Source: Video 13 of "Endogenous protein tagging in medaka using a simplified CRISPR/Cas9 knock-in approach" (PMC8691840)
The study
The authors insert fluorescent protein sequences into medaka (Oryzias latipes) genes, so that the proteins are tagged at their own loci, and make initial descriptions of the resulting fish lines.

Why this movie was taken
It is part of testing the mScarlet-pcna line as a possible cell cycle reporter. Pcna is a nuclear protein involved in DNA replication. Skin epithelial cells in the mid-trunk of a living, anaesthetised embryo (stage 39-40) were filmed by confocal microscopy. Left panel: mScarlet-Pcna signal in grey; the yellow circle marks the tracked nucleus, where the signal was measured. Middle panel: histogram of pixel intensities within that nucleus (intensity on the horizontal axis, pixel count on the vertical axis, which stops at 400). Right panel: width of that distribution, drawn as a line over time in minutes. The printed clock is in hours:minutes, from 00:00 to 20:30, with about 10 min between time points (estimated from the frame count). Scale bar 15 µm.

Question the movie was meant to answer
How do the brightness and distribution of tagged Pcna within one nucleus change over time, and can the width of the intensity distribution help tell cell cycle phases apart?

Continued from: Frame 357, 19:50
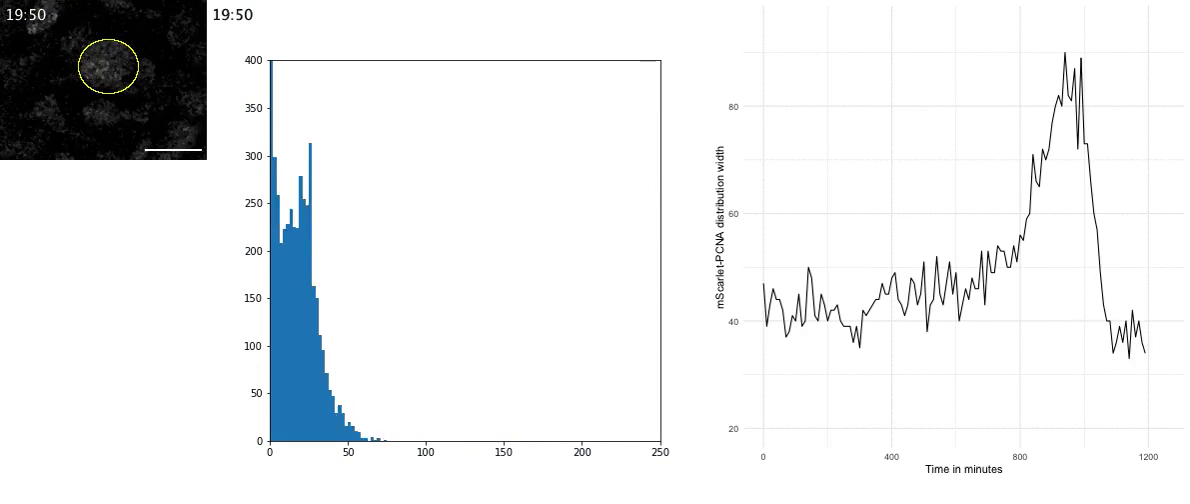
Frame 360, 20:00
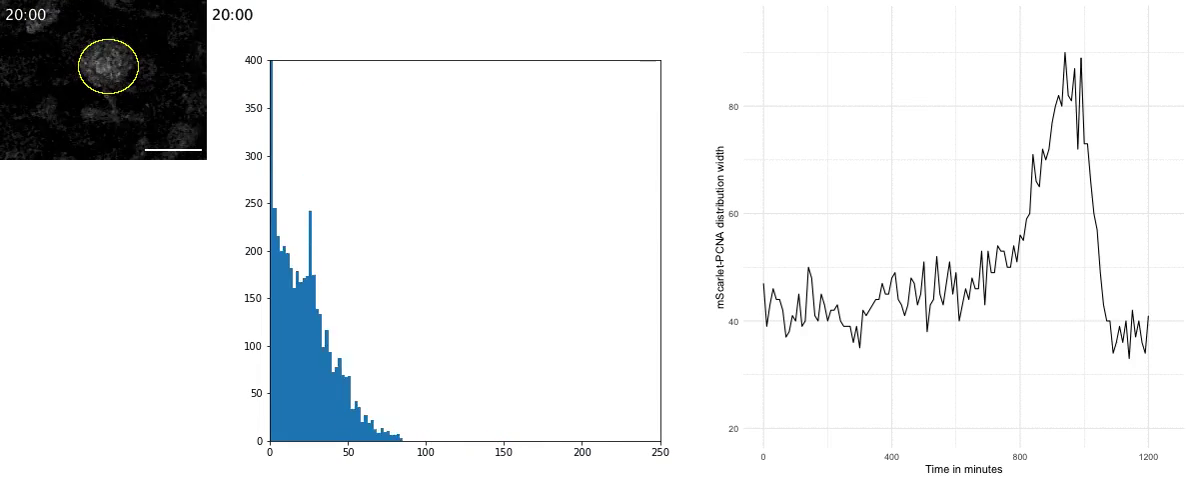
The cell remains in its post-replication state, most likely G2, with Pcna confined to one intact nucleus and no return of coarse replication foci. The nucleus does become brighter, by about 40 percent between 19:50 and 20:00, to the highest level since the foci vanished. Fewer pixels lie below about 28 and more between 30 and 80, with the tail lengthening from about 75 to 85. That upward shift through the distribution resembles more Pcna signal across the nucleus rather than clamps gathering at a few sites. The nucleus does not clearly change in area.

A G2 cell rounding up before division could bring more nuclear Pcna into the optical section, but so could a small shift in depth. The neighbours do not brighten overall, but a streak beside the nucleus suggests that the embryo moved slightly during this scan, and the signal was unusually low just before. The width moves from 34 to 41, still within the post-S range, so it barely registers this change. Nuclear envelope breakdown should release Pcna into the cytoplasm; its retention here argues against the cell having passed that point.

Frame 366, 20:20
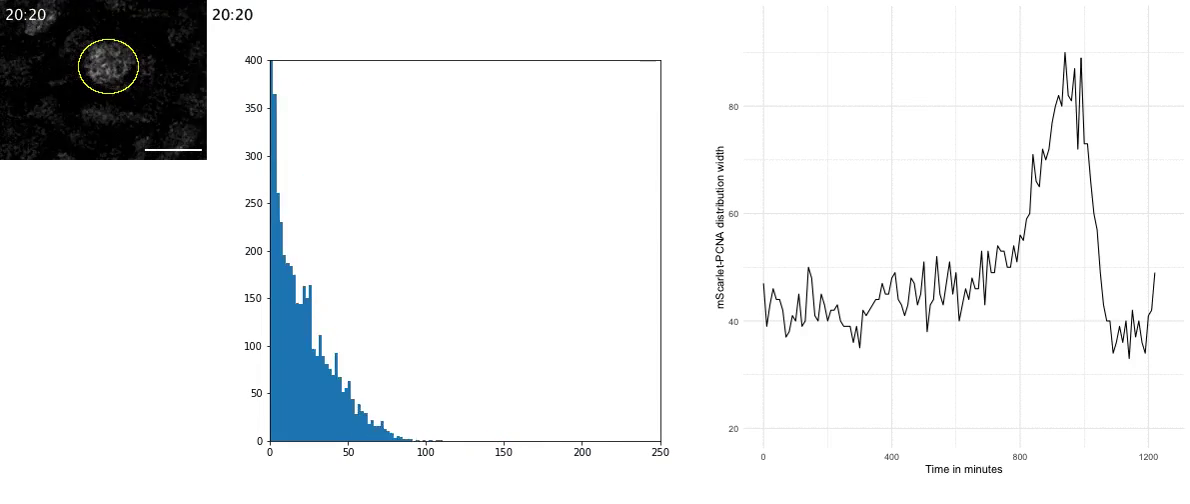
The cell still holds its Pcna in one intact nucleus, but by 20:20 the protein is less evenly spread, perhaps because the cell is moving from G2 toward mitosis. At 20:10 Pcna is still finely grained, with many pixels between about 15 and 26. Ten minutes later that middle group has shrunk, many more pixels lie near zero, and the tail reaches about 110, as brighter, curved patches appear beside darker gaps.

In prophase, condensing chromosomes can exclude free Pcna and leave it in the spaces between them, which would produce this mottling. A new S phase is unlikely so soon, and the patches are far dimmer than the earlier foci. Some dark pixels may lie outside the nucleus, which fills the circle slightly less, and focus or noise could also contribute.

The width goes from 41 to 42 to 49, above the post-S range but within pre-S values, so it cannot identify prophase by itself. Nuclear envelope breakdown has not occurred.

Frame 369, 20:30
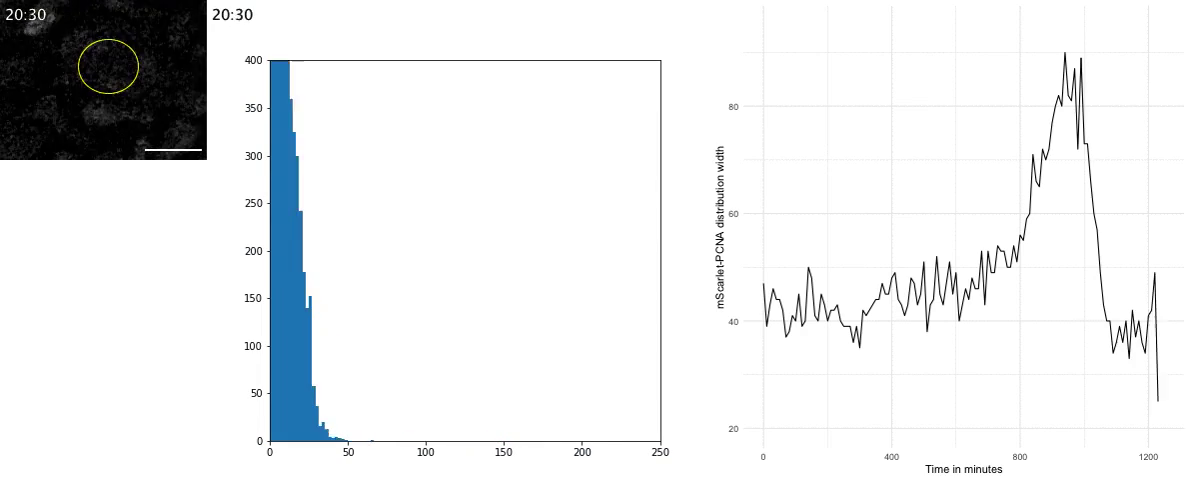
The cell has most likely entered mitosis: its nuclear envelope has broken down and Pcna has escaped into the cytoplasm. In ten minutes the bright, rounded nucleus gives way to a faint, even haze. Signal inside the former nucleus drops by nearly three quarters, while in the surrounding zone, dark until now, it nearly doubles, out to a region roughly 25 µm across. Nearly all pixels in the circle now fall below about 30, with a thin tail to 50. Dilution of free Pcna through the whole cell explains so fast a loss, with a gain just outside, better than degradation, bleaching or the nucleus leaving the focal plane, and the neighbouring nuclei remain visible. In HeLa cells the same rapid spread of Pcna label, with rounding of the cell, marks nuclear envelope breakdown (PMC3447815), and the study labels this time point as M.

This supports reading the mottling at 20:20 as prophase, and the roughly two and a half hours after the foci vanished as G2; HeLa cells take about 129 minutes from the last focus to breakdown (PMC3447815). Chromosomes and daughter cells are not seen, so division itself is not shown.

The width drops from 49 to 25, below every earlier value. A high width therefore marks S phase with coarse foci and a sudden collapse probably marks mitotic entry, while G1 and G2 still overlap and need the cell's history.

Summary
Pcna is a ring-shaped clamp that holds polymerases on replicating DNA, so its location in the nucleus reflects replication. In this skin epithelial cell, Pcna stayed finely grained for about 11 hours, with width between about 35 and 53. Its amount did change: the nucleus brightened by about half between 05:00 and 06:40 and stayed raised on average, while neighbours faded. The cell was in G1 or in early S phase with foci too fine to see; the study scores it as S throughout this time. From about 11:40 the width stayed slightly raised and the fine pattern began to persist between time points. Distinct foci stood out by 14:00 and brightened, with width peaking near 90 at 15:40. Large foci lasted to about 16:40 and were gone by 18:00, as clamps probably returned to the nucleoplasm. Pcna then lay evenly in an intact nucleus for over two hours, in G2. The nucleus brightened at 20:00, became mottled at 20:20, and by 20:30 its Pcna had spread as a faint haze into the surrounding cell. Nuclear envelope breakdown at mitotic entry best explains this, but no chromosomes or daughter cells were seen.

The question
The movie answers this partly. Pcna first rose in amount, then changed mainly in distribution: between 13:00 and 15:40 the mean rose only modestly while foci stretched the tail to nearly 245, against about 75 at 04:40 and 19:50. A sustained width above about 60 therefore marks coarse foci, and the drop to 25 at 20:30 marks mitotic entry. The peak is the usual sign of the S/G2 transition in human cells (PMC5464964), and the study places the transition there, at 15:40. Foci persist for about two hours more, so counting G2 from the last focus, as in HeLa cells (PMC3447815), would place it near 17:40 to 18:00. Width does not show when S phase began: before about 11:30 it mostly follows brightness and noise. It also cannot separate G1 or early S from G2, because the 04:40 and 19:50 distributions look alike and only the cell's history distinguishes them. This is one dim nucleus without an independent phase marker, so thresholds need more cells.

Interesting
First, amount and distribution changed at different times. Nuclear Pcna rose from about 05:00, but lasting fine sites appeared only from about 11:40 and coarse foci from 14:00. The rise could mark S-phase entry, as in human cells, or late G1. Confidence that the amount rose is moderate, since neighbours did not brighten; what it marks is a guess. EdU pulses at matched Pcna levels, or higher-resolution z-stacks, would test it.

Second, the two markers of the S/G2 transition disagree here by about two hours, giving a G2 of nearly five hours or under three. The foci seen after the peak may be the last heterochromatin replicating, or clamps waiting to be unloaded. The gap is clear, but its meaning is not. EdU pulses just after the width peak would show whether DNA is still being made, and depleting Atad5 would test unloading.

Third, the nucleus brightened and then became mottled in the 30 minutes before its Pcna escaped. Rounding and condensing chromosomes that exclude Pcna could explain this, making it a useful prophase sign. Confidence is moderate to low. Co-imaging a histone label in z-stacks every minute would test it and rule out focal drift.

